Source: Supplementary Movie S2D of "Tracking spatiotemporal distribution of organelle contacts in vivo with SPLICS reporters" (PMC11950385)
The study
The authors use SPLICS, split-GFP sensors that fluoresce where two organelle membranes lie close together, to follow several types of organelle contact over time in zebrafish neurons, Drosophila wing neurons and mouse motor neuron-like cells.

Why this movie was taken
It is the live recording for one contact type in Drosophila. A living 2-day-old adult fly carries UAS-SPLICS-P2A for short-range ER–plasma membrane contacts (inserted at attP40), expressed in neurons with Gal4. The single channel, shown in yellow, is the reconstituted reporter signal; puncta are read as contact sites. The matching figure panel shows the wing nerve in the arch region. Spinning disk microscopy, stated rate 0.5 frames per second (2 s apart), so 40 frames would cover about 80 s; no clock or scale bar is visible in the frames supplied.

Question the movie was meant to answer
How are the reporter puncta distributed in the wing neurons, and what, if anything, do they do over time?

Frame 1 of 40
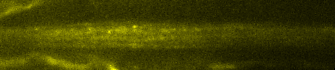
The wing nerve is a bundle of sensory axons running inside a vein, carrying signals from the wing's sense organs toward the thorax. In neurons generally, a continuous network of thin ER tubules runs along each axon and comes within tens of nanometres of the plasma membrane at tethered sites, where lipids are transferred and calcium entry and store refilling are coordinated. SPLICS reports the closest of these appositions: one GFP fragment sits on the ER and the other on the plasma membrane, and fluorescence appears only where they can meet. Reassembled split GFP is usually very stable, so a lasting punctum need not mean a contact that is naturally long-lived.

At the start, the nerve shows few discrete contacts: two bright puncta, one near the nerve's edge, and several fainter ones stand out from a hazy, faintly lengthwise-streaked signal. That haze could be many unresolved contacts in packed axons, out-of-focus reporter or tissue autofluorescence; the bright strands beside the nerve are probably cuticle. The nerve dims toward one end, perhaps because it leaves the focal plane, so fewer puncta there may not mean fewer contacts. The recording can now test whether these puncta stay anchored, travel along axons, or appear and vanish.

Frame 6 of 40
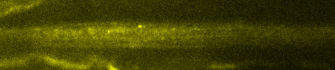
One bright ER–plasma membrane reporter punctum, the one at the nerve's edge, is moving along the axon axis rather than staying anchored. It barely shifts for the first few seconds, then creeps toward the dimmer end of the nerve, covering roughly a fifth of the nerve's width in about 10 s at the stated rate. The other bright punctum and the neighbouring cuticle hold their positions, so the fly or stage drifting cannot explain this.

A contact could slide if motors or growing microtubules pull an ER tubule along while its tethers and reporter diffuse in the fluid plasma membrane. Alternatively, because reassembled GFP is so stable, the punctum may be reporter taken into an endosome or autophagosome and carried as cargo; one channel cannot separate these. The stationary punctum fits a locally tethered site. A fainter spot shows for about 4 s beside each bright punctum: on the side of the stationary one away from the dim end, and just inside the edge one. Both stand clear of the noise but are lost too soon to tell contacts forming and breaking from reporter passing through.

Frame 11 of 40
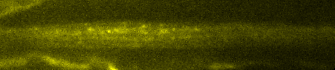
The moving reporter punctum at the nerve's edge probably divides, or was two overlapping structures that now separate. Within about 2 s it loses nearly half its signal while a fainter spot emerges just ahead of it and pulls away toward the dimmer end. The leading spot keeps running, covering about two-thirds of the nerve's width by the end of the interval, several times as fast as the trailing one, which only creeps on.

The stationary punctum stays bright, so bleaching does not explain the dimming. Because reassembled split GFP rarely comes apart, contact dissolution is a poor explanation too. The leading spot carries roughly as much signal as the trailing one lost, which fits reporter being shared between two membrane pieces better than a shift out of focus. A quick departure along the axon would suit a transport carrier on microtubules, though a stretched ER tubule could also split a contact, so cargo and sliding contact remain unresolved.

A much fainter spot at the nerve's outer margin, between the two bright puncta, also drifts toward the dim end, by about a third of the nerve's width. Other patches deeper in the nerve brighten unevenly, without a clear track.

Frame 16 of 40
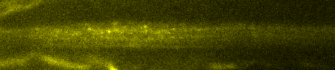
Reporter structures now move at different speeds and in both directions along the nerve, while most puncta hold their place. The spot that ran ahead at the nerve's edge continues for about another third of the nerve's width, slows near a fixed punctum farther toward the dim end, and cannot be separated from the background after about 6 s. The trailing punctum stays compact and advances by less than a tenth of the nerve's width in about 10 s. It does not regain its earlier brightness, which supports a real separation over a passing focus change.

Two structures go the other way. The faint spot at the outer margin turns back by about a third of the nerve's width, then pauses. The bright stationary punctum broadens away from the dim end at about 4 s, and by 8 s a separate spot lies on that side, about a third of the nerve's width off. Wing sensory axons have microtubules with their plus ends pointing away from the cell body (PMC4732301), so if these are carriers on microtubules, travel both ways needs opposing motors; contacts sliding with ER tubules remain possible.

The stationary punctum and several fainter ones barely move, as expected if local tethers hold ER against the plasma membrane, though stalled reporter-bearing vesicles would look the same.

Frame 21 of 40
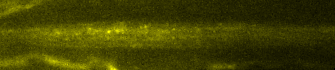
The puncta now look mostly anchored: the edge punctum, which had been creeping along the nerve, makes no clear net advance over these 10 s, although its brightness fluctuates. The sequence of movement, slowing and pause suits cargo that stalls, but also a sliding contact whose ER tubule has become tethered.

The mobile spot beside the bright stationary punctum, on the side away from the nerve's dim end, may briefly reach it. The spot holds its place for about 4 s; at about 6 s the bright punctum is strongly elongated toward it. Yet 2 s later the punctum is compact again and a weaker spot is back near its earlier position. A short excursion and return, or overlap of structures in packed axons, fits this better than fusion, and the stationary punctum is only slightly brighter afterwards.

The faint spot at the outer margin, having paused, sets off again toward the dim end from about 6 s, growing more diffuse as it goes. The patch just beyond the stationary punctum sharpens only in the last frame, too briefly to call a new contact or a carrier that passed through.

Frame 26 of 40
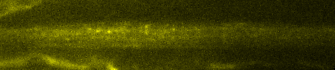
The mobile reporter spot beside the bright anchored punctum now brightens and moves away from the dim end, opposite to the edge punctum's earlier travel. Weak at first, it stands out at about 6 s, roughly a quarter of the nerve's width from the anchored punctum, and by 10 s the gap is about half the nerve's width. The anchored punctum dips, then regains its brightness, so it shows no lasting loss of reporter, which argues against fission.

Where the reporter came from is less clear. At about 4 s the anchored punctum broadens mostly on its dim-end side while the patch there fades, as if a structure from that patch were passing the anchored site. But a weak spot was already present on the far side, so an existing structure could simply have brightened. Movement both ways suits motor-driven transport on microtubules, though the cell body's direction is unknown here.

The edge punctum stays nearly parked, advancing by less than a tenth of the nerve's width. The faint outer-margin spot drifts a little farther toward the dim end. In the dim stretch, a compact spot flashes up at the nerve's edge at about 4 s, too briefly to track.

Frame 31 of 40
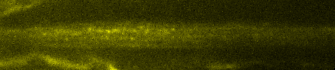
The mobile reporter structure reverses. Having retreated from the bright anchored punctum, it now moves back toward it and the nerve's dim end. It turns around within the first few seconds, covers about a fifth of the nerve's width by 6 s and pauses. In the last frame it is weaker and more spread out but still lies short of the anchored punctum, which has brightened and broadened slightly; the frames do not show the two meeting.

Such a reversal suits cargo pulled by opposing motors, or a contact shuttling with its ER tubule; a carrier simply passing the anchored site is less likely. Mitochondria in wing axons rarely switch direction a day after the fly emerges (PMC4732301), so if this is cargo it need not behave like them.

The edge punctum, parked and bright until 8 s, is abruptly gone from its place at 10 s, while a fainter fixed spot just inside it remains. That is too local for bleaching. A weaker spot about a quarter of the nerve's width back, away from the dim end, may be the same structure running back; leaving the focal plane is the alternative. In the dim stretch a faint spot creeps onward at 6–8 s. On the anchored punctum's dim-end side, a patch brightens within 2–4 s and persists.

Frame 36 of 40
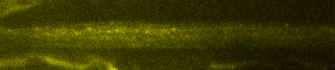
The bright anchored punctum and the fainter ones on either side hold position for the full 10 s, so local tethers, or stalled carriers, still dominate, but both conspicuous movers have left their places. Within 2 s the mobile structure lies well away from the anchored punctum, beside the next fixed punctum farther from the dim end. It has therefore reversed again rather than joining the anchored one. After that it cannot be separated, and the fixed punctum beside it looks broader at times; merging, overlap and loss from view all remain possible.

The edge punctum does not return to its parking place. At 2 s a spot lies at the nerve's edge more than half the nerve's width back, away from the dim end. It could be that structure on a fast return run, but it is lost in the next frame, so the link is tentative.

The patch on the anchored punctum's dim-end side blurs, then sharpens in the last frame, close to where it began, which need not mean a contact dissolved and re-formed. Farther along, one weak fixed site just inside the edge punctum's former place becomes more distinct, and a neighbouring spot appears by about 4 s and stays for 6 s.

At the nerve's edge in the dim stretch, a weak spot emerges by about 6 s and shifts slightly onward. It may be another slow carrier or sliding contact, and hints that this stretch is not empty of reporter.

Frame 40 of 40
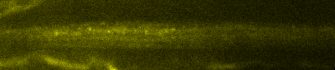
Most ER–plasma membrane reporter puncta end the recording where they began this interval, so anchoring still dominates. The central punctum, the fixed one next to it on the bright-end side and at least one toward the dim end keep their positions. The patch that had just sharpened beside the central punctum weakens again. Farther along, a fixed site flares in one frame at about 2 s, too briefly to call a contact formed or lost.

Movement has not stopped. The weak spot at the edge of the dim stretch keeps creeping away from the bright stretch, by more than a quarter of the nerve's width in 8 s, as a slow carrier or sliding contact would. A faint spot at the outer margin appears to drift the opposite way.

Farthest from the dim end, a punctum that was already weakly present brightens in place from about 4 s and becomes one of the brightest, while another, nearly a nerve's width away, dims and only partly recovers. Both are visible together at 4 s, so one structure hopping between sites is unlikely. More reporter assembling at an existing contact, or a carrier arriving and stalling there, is possible, as is separate refocusing.

Over the movie, the reporter reveals mostly stationary sites with occasional, sometimes reversing, movement. The data cannot establish contact lifetime, or whether mobile puncta are sliding contacts or cargo.

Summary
In fly wing sensory axons, tethers bring ER tubules close to the plasma membrane; elsewhere, such contacts support lipid transfer and calcium handling. SPLICS lights up where its two GFP halves meet, but the reassembled halves separate poorly (PMC5988678), so a punctum may outlast the contact that formed it.

At the stated rate, the movie covers about 78 s. A central punctum held its place throughout, with fainter fixed ones on either side, over hazy signal. The edge punctum crept toward the dim end of the nerve from 0 to 30 s, less than half the nerve's width. At 12–14 s a spot separated from it, taking roughly the signal it lost, and ran about one nerve width by 26 s. The edge punctum then stayed nearly parked until it vanished abruptly at 60 s. A second structure shuttled on the bright-end side of the central punctum from about 28 to 62 s, reversing at least twice, and was lost beside the next fixed punctum. A faint spot at the outer margin also went back and forth, and another crept along the dim stretch from 64 s to the end. Late on (70–78 s), one existing punctum brightened in place while another faded. Fixed puncta and cuticle exclude drift. Fixed sites do not brighten and fade in step, so a shared focus shift does not explain the flicker; noise and local changes do better. The whole field, cuticle included, dims by about a fifth after 30 s.

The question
The movie answers this partly. Reporter puncta are sparse and uneven, recurring at a few positions along the nerve, mostly in its brighter stretch and toward one side (frames 11, 21, 31 and 40). Most stay put: the central punctum is in the same place in frames 1 and 40. A minority move along the axon axis, in either direction: the edge punctum in frames 1–16, its fast leading spot in frames 7–14, the shuttling structure in frames 15–32 and the dim-stretch spot in frames 33–40. The separation at the edge is well supported, though two overlapping structures could also part. Fusion, and contacts appearing or dissolving, are not secure. One channel and one plane cannot show whether mobile puncta are contacts or cargo, nor how long contacts last.

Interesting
1. Mobile reporter moves in distinct ways: a fast run, slow creeping with parking, and repeated reversals. Opposing motors could pull reporter-bearing carriers, or contacts could slide with their ER tubules. Wing sensory axons have uniformly oriented microtubules, plus ends outward (PMC4732301), so a carrier on them that reverses should be switching motors. Movement is fairly certain, single-structure identity moderately so, mechanism unknown. Image with ER, plasma membrane and endolysosome markers, then impair kinesin or dynein.

2. Several puncta recur at fixed positions, suggesting stable tethering sites, perhaps near local cytoskeletal anchors. Their persistence is clear, but stable GFP or stalled carriers could explain it. Deplete ER–plasma membrane tethers, and compare with a reversible contact sensor.

3. Puncta concentrate toward one side of the nerve, with few on the other. Some axons may form more contacts or express more reporter, though focal depth could produce this too. I have low confidence in a biological cause. Take z-stacks, co-express a cytosolic marker and label single neurons.

